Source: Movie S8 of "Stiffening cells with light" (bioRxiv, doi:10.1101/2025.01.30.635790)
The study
The authors measure the mechanics of single cells by profile microindentation, viewed from the side, and test whether exciting fluorescent probes or photosensitizers with light affects them.

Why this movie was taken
It is the no-light control of a pair. A detached bovine aortic endothelial cell was incubated with pheophorbide a, a photosensitizer used in photodynamic therapy, encapsulated in polymer micelles. It goes through the "before-after" protocol: two indentations (cycles 1-2), a 10 s period, here without fluorescence excitation, then two more (cycles 3-4). Transmitted light, single panel; no fluorescent marker is shown. Left: stiff micropipette holding the cell, moved along the horizontal axis by a piezo stage. Right: microindenter, a flexible glass micropipette ending in a bead, whose deflection gives the force. For these cells the stage is withdrawn once a preset force of 3 nN is reached. The cycle number is printed; playback is accelerated 4x; there is no clock. Scale bar 5 µm. Room temperature.

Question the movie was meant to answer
How does a photosensitizer-loaded cell respond to successive indentations when it is kept without excitation light, and does its response differ between cycles?

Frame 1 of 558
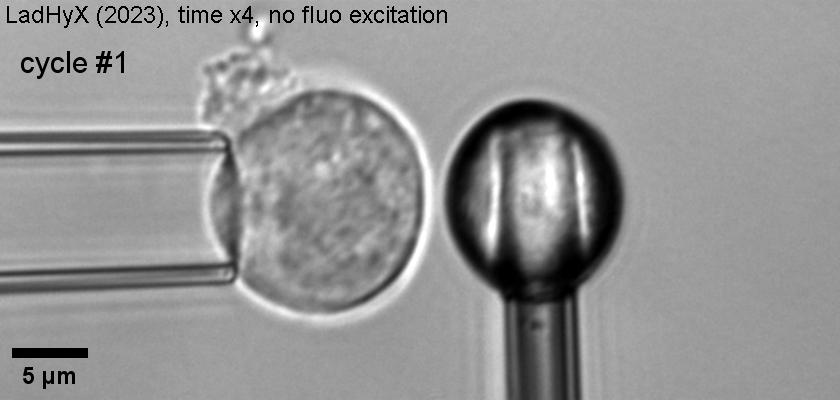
The cell is an endothelial cell that has lost its attachment to a substrate, so its actomyosin cortex, no longer spread by adhesions, has pulled it into a near-sphere about 13-15 µm across. In rounded cells generally, this thin contractile layer under the plasma membrane sets much of the resistance to a shallow push, with the cytoplasm and nucleus contributing more as the indentation deepens and viscous flow making the response depend on speed.

The cell should also carry pheophorbide a, delivered by micelles. When excited, this photosensitizer produces reactive oxygen species, chiefly singlet oxygen, that can oxidize membrane lipids and proteins; without excitation it should be largely inactive. The four indentations to 3 nN therefore test whether loading, handling and repeated pushing change the mechanics by themselves.

At the start of cycle 1 the cell is still unloaded: a narrow gap separates its smoothly curved free side from the bead. Gentle suction holds it, drawing only a shallow cap into the pipette mouth, as expected if cortical tension resists aspiration. Its outline is continuous and its interior finely granular, with no blebs on the free surface, so it looks intact. A granular clump beside the pipette rim is probably debris or a cell fragment, though blebbed material from this cell cannot be excluded.

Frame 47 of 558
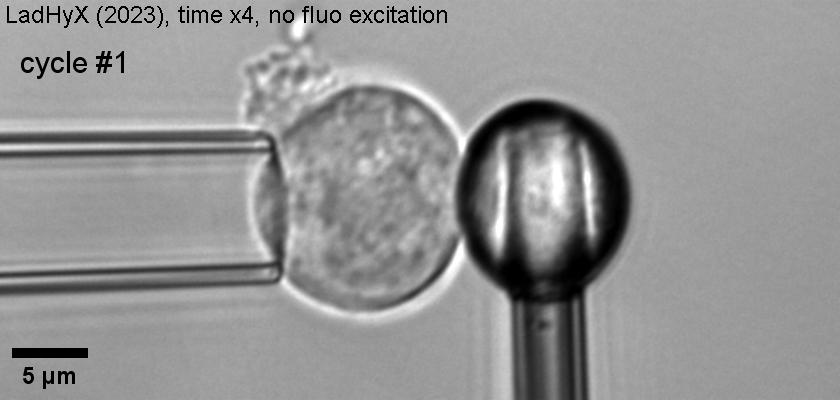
The cell is now taking up its first load: its cortex is being dented by the bead and is pushing back through tension and elasticity, with a probable contribution from the cytoplasm beneath. The gap closes a little before the middle of the interval. Since then the bead has pressed roughly 0.9 µm into the cell's free side and been deflected by about half as much, 0.5 µm. Nearly all of this deflection comes late in the push, although the pipette advances steadily. That fits a contact that widens and recruits more of the cell body as the dent deepens, so this nonlinearity need not mean active stiffening.

The deformation is largest next to the bead. Granules near the pipette hardly shift relative to the rim, while those on the bead side lag by about 0.2 µm, and the sides widen by little more than 0.1 µm in all. No bleb or leak appears, so membrane and cortex seem to hold together. The cap in the pipette deepens by less than 0.1 µm, so little cytoplasm is displaced backward. The granular clump travels with the cell, so it is attached to the cell or rim rather than free-floating.

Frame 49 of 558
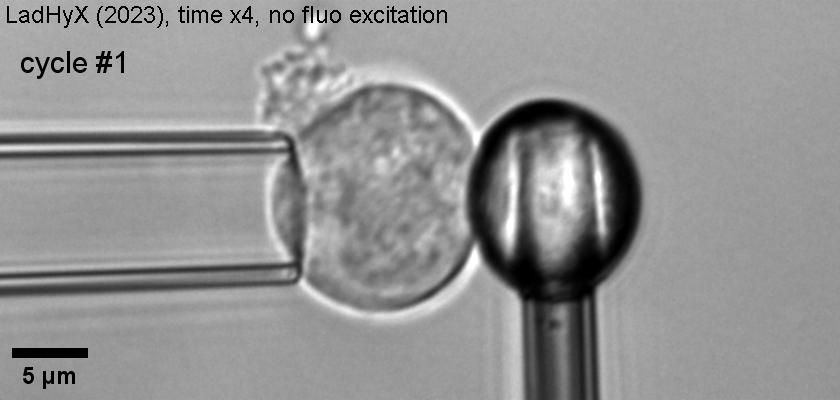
The cell is pushed abruptly and passes about 60% of the push on to the bead, against a little over 40% late in the slow advance before. Almost all of this comes between two consecutive frames: the pipette jumps about 1.2 µm, some twenty times its usual step, the bead is carried about 0.7 µm, and the cell takes up the remaining 0.5 µm or so as a deeper dent. The contact visibly broadens as the cortex wraps further around the bead.

Two passive effects could raise the share transmitted. A wider contact engages more cortex and cytoplasm. If the jump was really this fast, and not frames missing from the movie, the viscous part of the response also had less time to relax; attached endothelial cells of this type have an apparent stiffness that depends on indentation depth and speed (PMC4746699). No active cellular response is needed.

The cell makes room for the dent by bulging elsewhere: its full width grows by 0.1-0.2 µm and the cap inside the pipette deepens by about 0.1 µm. That fits nearly incompressible cytoplasm being redistributed under an intact membrane, which still shows no bleb. Withdrawal has not begun, so recovery and any lasting dent cannot yet be judged.

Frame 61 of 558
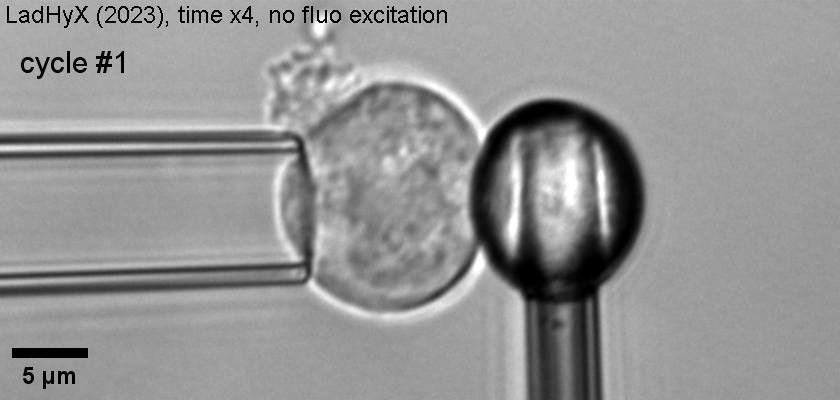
The cell is relaxing under load while it is still being compressed. For the first three frames after the abrupt push the bead hardly moves, although the pipette advances by more than 0.1 µm. The cell then passes on roughly 40% of each step. Over the whole interval the pipette advances about 0.6 µm and the bead about 0.2 µm, leaving the cell about 0.4 µm shorter. Such a pause in force, followed by renewed transmission, is what a viscoelastic cortex and cytoplasm would give as they flow after a sudden strain; endothelial cells held at fixed indentation lose force as a weak power law of time (PMC4746699). A real softening of the cortex would not be expected to let transmission pick up again. The bead is now deflected by about 1.4 µm, and the cell is about 1.7 µm shorter than at first contact.

Bright granules in mid-cell move forward by about 0.5 µm, between the pipette's and the bead's displacement, and granules nearer the bead lag further. The strain therefore reaches into the cytoplasm and is not confined to the cortex under the bead. The free surface remains smooth and the cap in the pipette barely deepens, so neither membrane detachment nor marked backward flow is apparent.

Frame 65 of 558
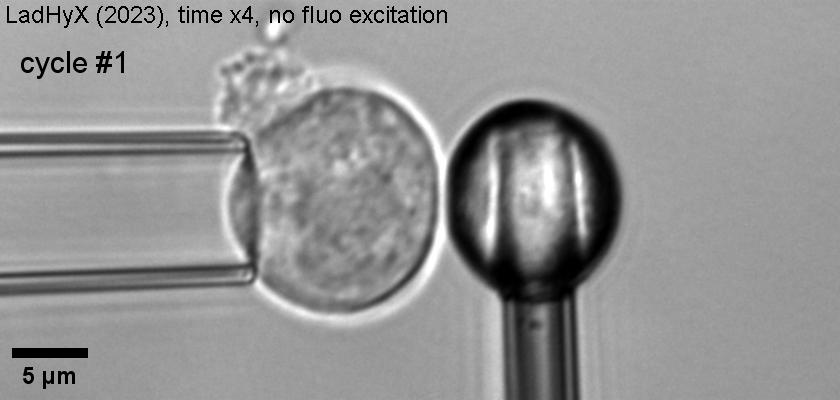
The cell has been unloaded, and most of its deformation recovers within these four frames. The pipette withdraws about 3.5 µm, some fifteen times faster per frame than it advanced, while the bead springs back about 1.5 µm and the cell re-extends by roughly the same amount. Such quick, smooth recovery suggests that the cortex stored much of the load elastically, and that its tension pulls the dent out as the force falls. It is not yet complete: just after separation the cell is 0.2-0.3 µm shorter from rim to free side than before it was touched, and its free side slightly flatter, as expected of a viscous part that recovers more slowly.

The contact shrinks progressively, and in its last frame the bead is drawn about 0.25 µm beyond its free position, toward the cell. That is about one sixth of the peak deflection. Attached cells of this type show a similar adhesive pull on retraction, 0.14 of the maximum force in one example (PMC4746699), so membrane-bead adhesion is likely, with some suction from liquid entering the opening gap possible. No tether can be seen.

With no bleb or spilled cytoplasm visible, the loaded cell shows no gross damage from its first indentation without excitation.

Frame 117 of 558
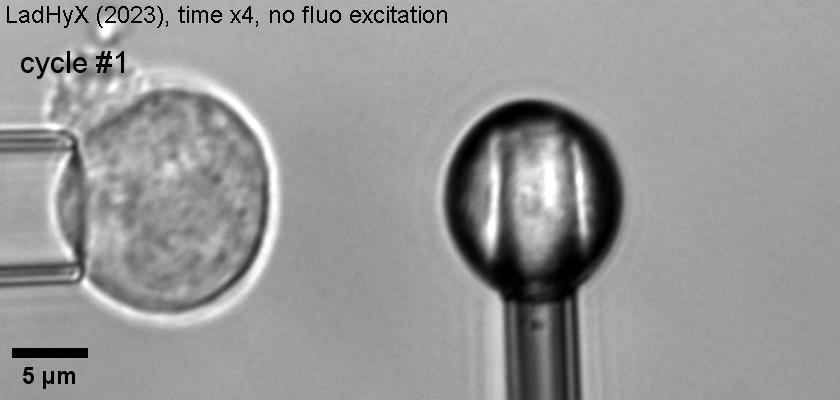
The cell is resting unloaded and goes on recovering slowly. The pipette carries it about 11 µm clear of the bead, then holds it still. Its length from rim to free side grows by nearly 0.2 µm, from about 11.9 to almost 12.1 µm, quickly at first and then more and more slowly, and its slight extra width at release shrinks back. Two phases are therefore present: a fast recoil that restores most of the shape, as expected of cortical tension and elasticity, and a slow creep that fits viscous flow of cortex and cytoplasm. The gently flattened free side is not a dent, because its curvature is now about what it was before the first push.

The bead stays 0.05-0.09 µm toward the cell while the pipette retreats, even across a wide gap, and drifts back to its free position after the pipette stops. A thin membrane tether too fine to see could do this; drag from the retreating pipette is another possibility at this tiny displacement.

The granules keep their arrangement and the cap in the pipette stays shallow and steady, so there is no sign of large-scale cytoplasmic flow or progressive aspiration. No bleb forms, which argues against delayed gross damage from the first push without excitation.

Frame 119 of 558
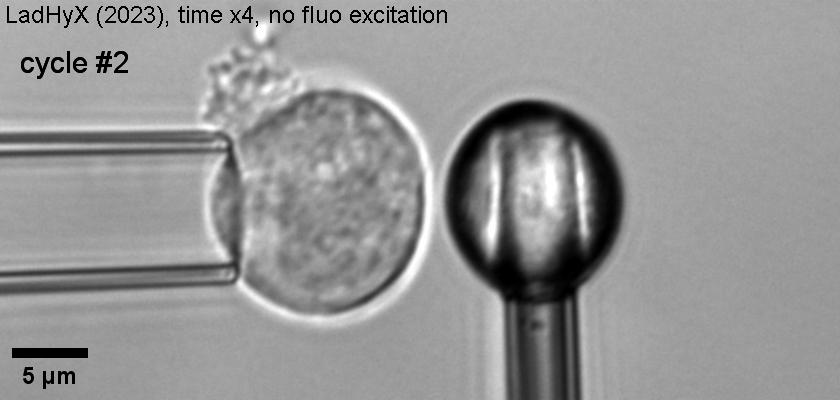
The cell begins its second cycle unloaded, with essentially the shape it had before its first push. The pipette has carried it about 10 µm forward between two consecutive frames and then resumes its slow advance. The unmoved bead is still about 1.5 µm from the free side, so this is an approach, not the start of indentation.

The cell is about 12.1 µm long from rim to free side, within about 0.05 µm of its length before first contact, so the slow recovery is nearly complete. Its width and the curvature of its free side also match the start, and its granules travel with it in much the same arrangement. Only the cap in the pipette is slightly deeper than at the start of the movie, by less than 0.1 µm. Its cortex and grip at the rim therefore tolerate the transfer without measurable deformation or slippage. The jump may hide an edited gap, so the recovery time before this push is uncertain.

Cycle 2 thus starts from nearly the same geometry as cycle 1, and no bleb has appeared without excitation. Whether the first push softened or stiffened the cell can be judged only after contact.

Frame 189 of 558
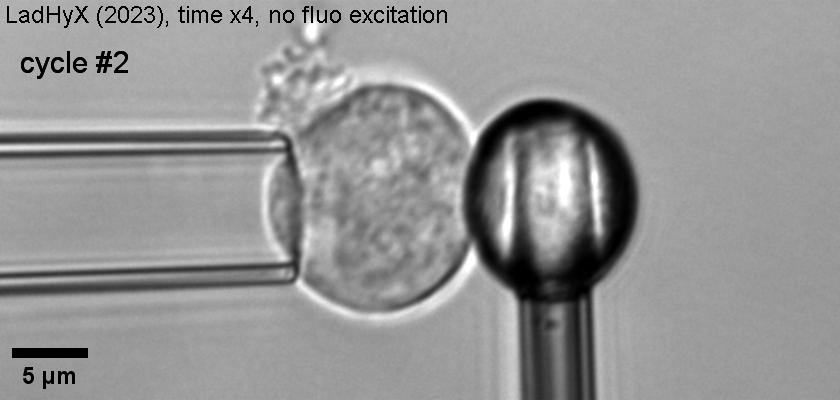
The cell is now in its second loading. Its cortex yields easily at first, then passes more of the push on to the bead. The pipette advances at a nearly constant rate by about 3.9 µm and closes the gap a little before the middle of the interval. Just after contact the bead barely moves; later it takes up almost half of each step. It ends about 1.0 µm deflected, with the cell shortened by about 1.3 µm. Because the advance is steady, this rise fits a widening contact that recruits more cortex and cytoplasm, as in the first push, and needs no active stiffening.

The mid-cell bright granules move almost as far as the pipette, so strain is greatest between them and the bead. The cell's full width grows by 0.2-0.3 µm and the cap deepens by about 0.15 µm, as displaced cytoplasm would require. No bleb appears.

The bead deflection is still below the roughly 1.4 µm reached in cycle 1, so the force has probably not reached its limit. Along the slow part of the first push, the same pipette position gave the same bead deflection to within about 0.03 µm. Without excitation, the first indentation has therefore left no obvious softening or stiffening.

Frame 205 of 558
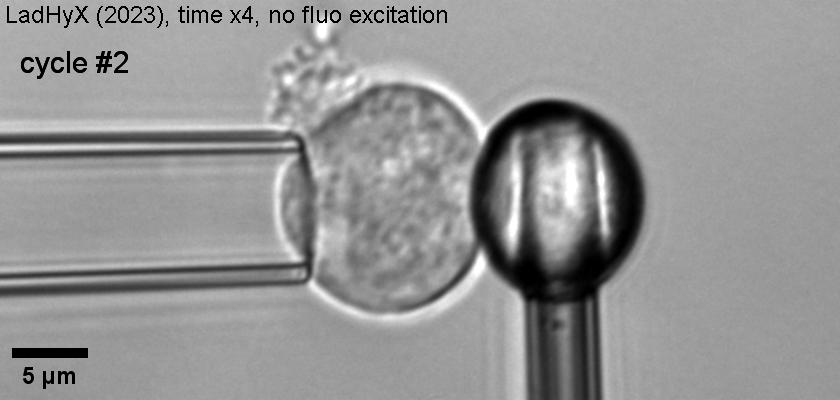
The cell is still being pushed in its second loading and passes about half of the advance on to the bead, as it did late in the previous interval. The pipette moves forward steadily by about 0.8 µm and carries the bead a little over 0.4 µm, so the cell shortens by about 0.4 µm more. The steps are smooth, with no sudden yield that would suggest cortical rupture. Its resistance is no longer rising much with depth, which fits a contact that grows only slowly now that the dent is broad, perhaps helped by relaxation during the slow push.

The cell's full width grows by a further 0.1-0.2 µm, as displaced, nearly incompressible cytoplasm would require, while the cap in the pipette hardly deepens. No bleb appears.

Bead deflection now totals about 1.4 µm, as at the peak of cycle 1, so the 3 nN limit is probably reached or very near. The cell has shortened by about 1.7 µm to get there, and the pipette stands at almost the same position as at that earlier peak. There is thus no sign that the first push, without excitation, softened or stiffened it.

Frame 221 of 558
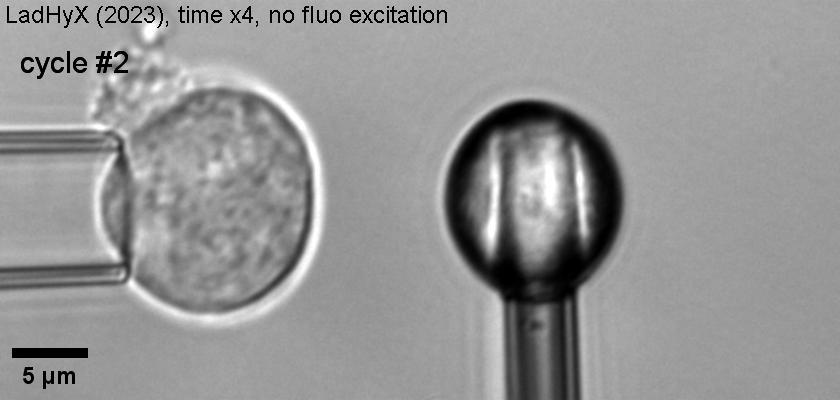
The cell has been released from its second push, and it recovers much as it did after the first. As the pipette withdraws, the bead springs back from 1.4 µm and the cell re-extends by about 1.5 µm within a few frames. Just after separation it is about 11.9 µm from rim to free side, then lengthens slowly to 12.0 µm while it is carried about 9 µm clear. The same two phases as before therefore appear: elastic recoil, probably of the tensed cortex, followed by slower viscous recovery.

At the last touch the bead sits about 0.24 µm on the cell's side of its free position, then returns. This repeat, almost equal in size to the first, strengthens the case for weak, short-lived membrane-bead adhesion; no tether is visible.

One small change does not recover: the cap in the pipette stays about 0.1 µm deeper than before this push. The squeeze probably forced a little cortex and cytoplasm past the rim, where suction now holds it. The free side is slightly flatter than before contact, with no bleb or leakage. Without excitation, two pushes have caused no visible damage or clear change in resistance, completing the baseline before the 10 s period.

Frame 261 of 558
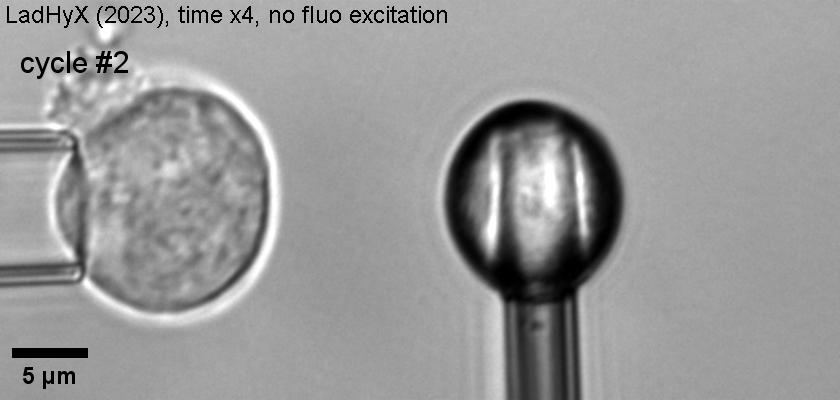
The cell is resting unloaded again and finishes its slow recovery. The pipette carries it about 3 µm further from the bead early on and then holds it still. From rim to free side the cell lengthens by another 0.05 µm or so, to almost 12.1 µm, which matches the end of the rest after cycle 1, and its free side rounds very slightly. The viscous part of the second push therefore relaxes on the same course as after the first.

The gentle flatness of the free side that remains is probably the cell's own shape, because a similar curvature was present before any contact.

The granules keep their arrangement. The cap in the pipette neither deepens nor draws back during the pause, so the small gain left by the second push is a step and not a creep; cortical tension appears to balance the holding suction at this new depth. No delayed bleb or swelling appears. Whether this pause already belongs to the 10 s period cannot be told from the cycle label, but it shows no spontaneous change without excitation.

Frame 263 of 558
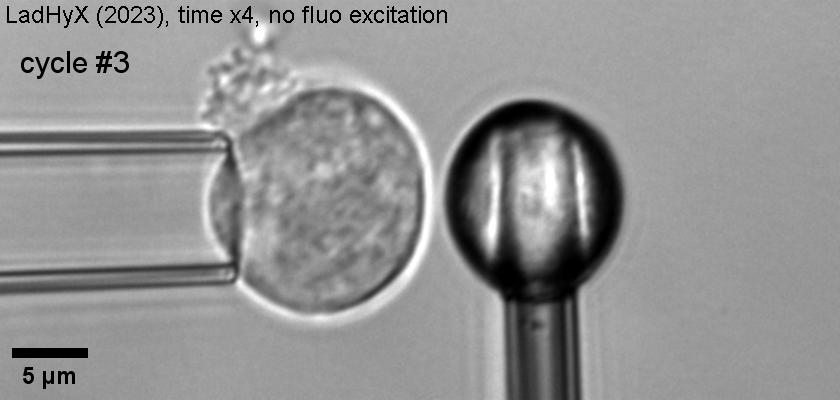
The cell enters its third cycle unloaded and still intact, so after the planned 10 s without excitation it shows no visible damage before being tested again. The pipette carries it about 10 µm forward between two consecutive frames, leaving a gap of about 1.5 µm to the unmoved bead. Contact has not begun.

The cell is about 12.1 µm long from rim to free side, slightly longer than in the last frames of the rest and equal to its length at the start of cycle 2. Its free side is also a little rounder. Both fit further slow recovery during an unshown interval. Its width is unchanged, and the cap keeps the depth it had after the second push. Cortical tension therefore still appears to balance the holding suction, with no swelling or bleb.

The interior looks darker and more contrasted next to the bead, but its granules keep largely the same places relative to the rim as during the rest. The cell has therefore neither rotated nor reorganized its cytoplasm greatly over the pause. Whether resistance has changed since the baseline awaits contact.

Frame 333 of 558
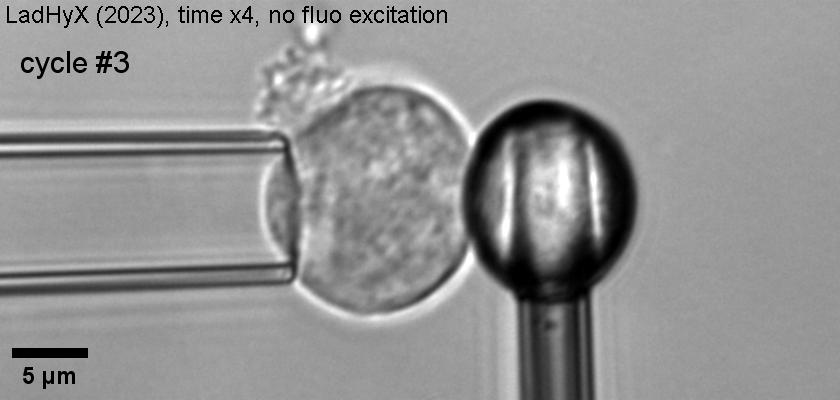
The cell is now in its third loading, the first after the unexcited pause, and resists as it did in cycle 2. The pipette advances steadily by about 3.8 µm. The cell meets the bead a little before the middle of this advance, then yields with almost no bead movement. Later it transmits about half of each step, ending about 1.2 µm shorter with the bead deflected by about 0.9 µm. In cycle 2 the same pipette position gave the same bead deflection to within about 0.02 µm, so no change in resistance can be resolved.

The contact rim spreads along the bead as the dent deepens, again fitting progressive recruitment of cortex and underlying cytoplasm. The mid-cell bright patch moves almost as far as the pipette, so strain remains greatest on the bead side. The cell's full width grows by 0.2-0.3 µm.

The cap deepens by only about 0.05 µm, less than in cycle 2, as though most of the material that can be pushed past the rim had already moved. No bleb appears. Load is still below the previous maximum, but so far neither photosensitizer loading without excitation nor two earlier pushes has produced softening or stiffening.

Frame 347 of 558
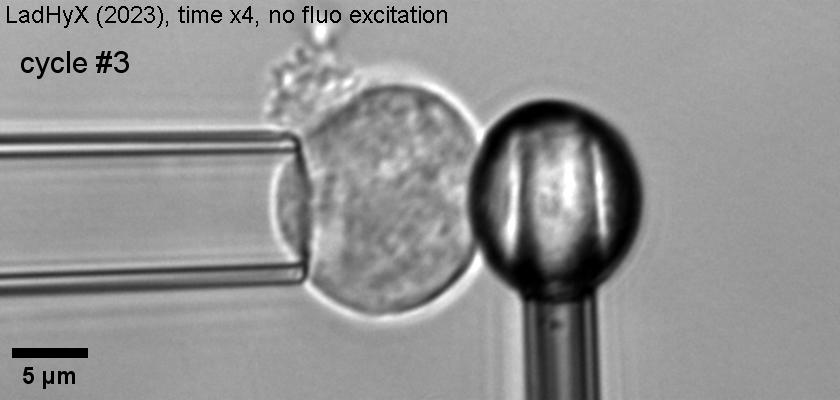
The cell is still being loaded in its third cycle and passes on about half of each step, as just before and as at the matching stage of cycle 2. As the pipette advances steadily by about 0.7 µm, the bead is carried nearly 0.4 µm and the cell shortens by about as much. Each step is smooth, with no sudden yield of the kind a tearing cortex might produce.

The cell's full width grows by about 0.1 µm while the cap in the pipette hardly changes, again as expected if nearly incompressible cytoplasm is squeezed sideways under an intact membrane. No bleb appears.

The cell has now shortened by about 1.5 µm for a bead deflection near 1.3 µm. That deflection is lower than the peaks of cycles 1 and 2 only because the pipette has not gone as far: at this same pipette position in cycle 2 the bead was deflected equally, to within about 0.02 µm. This argues against softening, and the unexcited pause has still caused no measurable mechanical change.

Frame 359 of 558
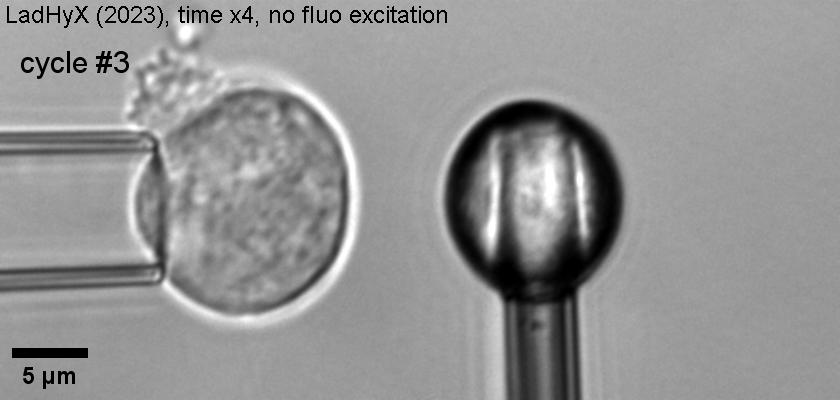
The cell has been released from its third push, and it recovers as it did in the two cycles before. Its length from rim to free side is back to almost 12.0 µm just after separation and creeps up slightly while the pipette carries it about 6.5 µm clear of the bead.

Early in withdrawal, bead recoil takes up most of the movement; just afterwards, the cell's re-extension does. That reverses the loading pattern, as expected when a broad contact shrinks and cortical tension rounds out the last of the dent, with some viscous lag.

The push turned back at a bead deflection of about 1.3 µm, roughly a tenth below the peaks of cycles 1 and 2, and the cell was squeezed correspondingly less. Because resistance at equal pipette position was unchanged, this reflects where the stage reversed and not a weaker cell. The gentler squeeze may also be why slightly less shape is left to recover.

The bead is again drawn about 0.2 µm toward the cell before release, consistent with weak adhesion. The cap keeps its depth and the surface stays bleb-free, so neither the unexcited pause nor this push visibly harmed the cell.

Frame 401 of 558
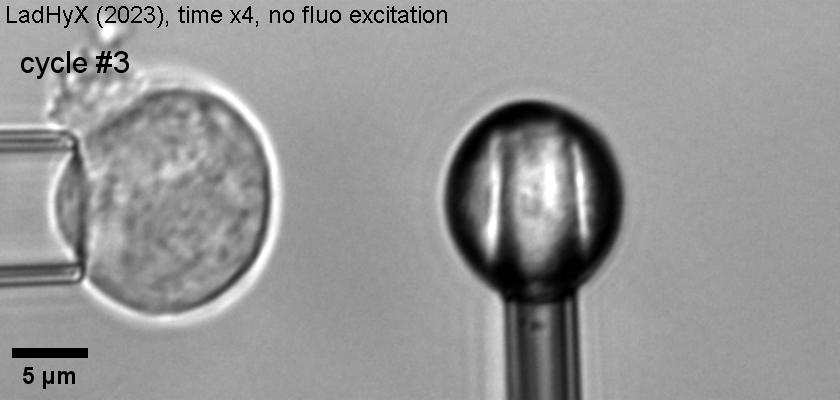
The cell is resting unloaded after its third push and completes its slow recovery. Early in the interval the pipette carries it about 5 µm further from the bead, then stops. From rim to free side it lengthens by a little over 0.1 µm, to about 12.15 µm, and its free side rounds slightly. This repeats the slow phase seen after the first two pushes and again fits viscous relaxation of cortex and cytoplasm following the elastic recoil. The cap in the pipette does not deepen, so cortical tension probably balances the suction without resolvable creep.

The bright mid-cell patch and most of the granules keep their places throughout, so no rapid cytoplasmic flow accompanies the recovery.

No delayed bleb or swelling follows the third push, so the loaded, unexcited cell still looks intact before cycle 4. Its resistance cannot be judged while it is out of contact.

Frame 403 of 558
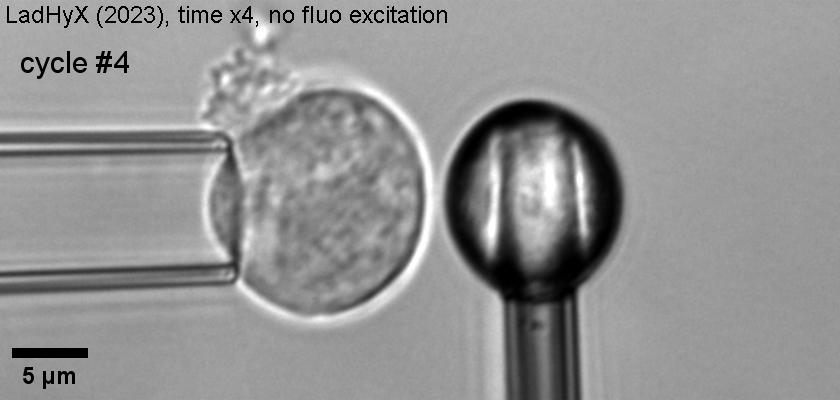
The cell begins its fourth and last cycle unloaded, with the same overall shape it reached while resting after the third push. The pipette carries it about 10 µm forward between two consecutive frames, leaving it about 1.5 µm short of the unmoved bead, so cycle 4 has not yet tested its resistance. It stays about 12.15 µm long from rim to free side, as long as before the first push, so no lasting shortening has accumulated. The cap in the pipette is no deeper than in cycle 3, although it remains nearly 0.2 µm deeper than at the start of the movie. Cortical tension therefore probably still balances the suction after three pushes.

The interior is more contrasted beside the bead, but its granules stay in the same places as during the rest. Compared with the start of the movie the pattern has changed gradually, as slow organelle motion, a slight rotation or a small focus drift could each produce. Without excitation, the cell still shows no bleb, swelling or leakage.

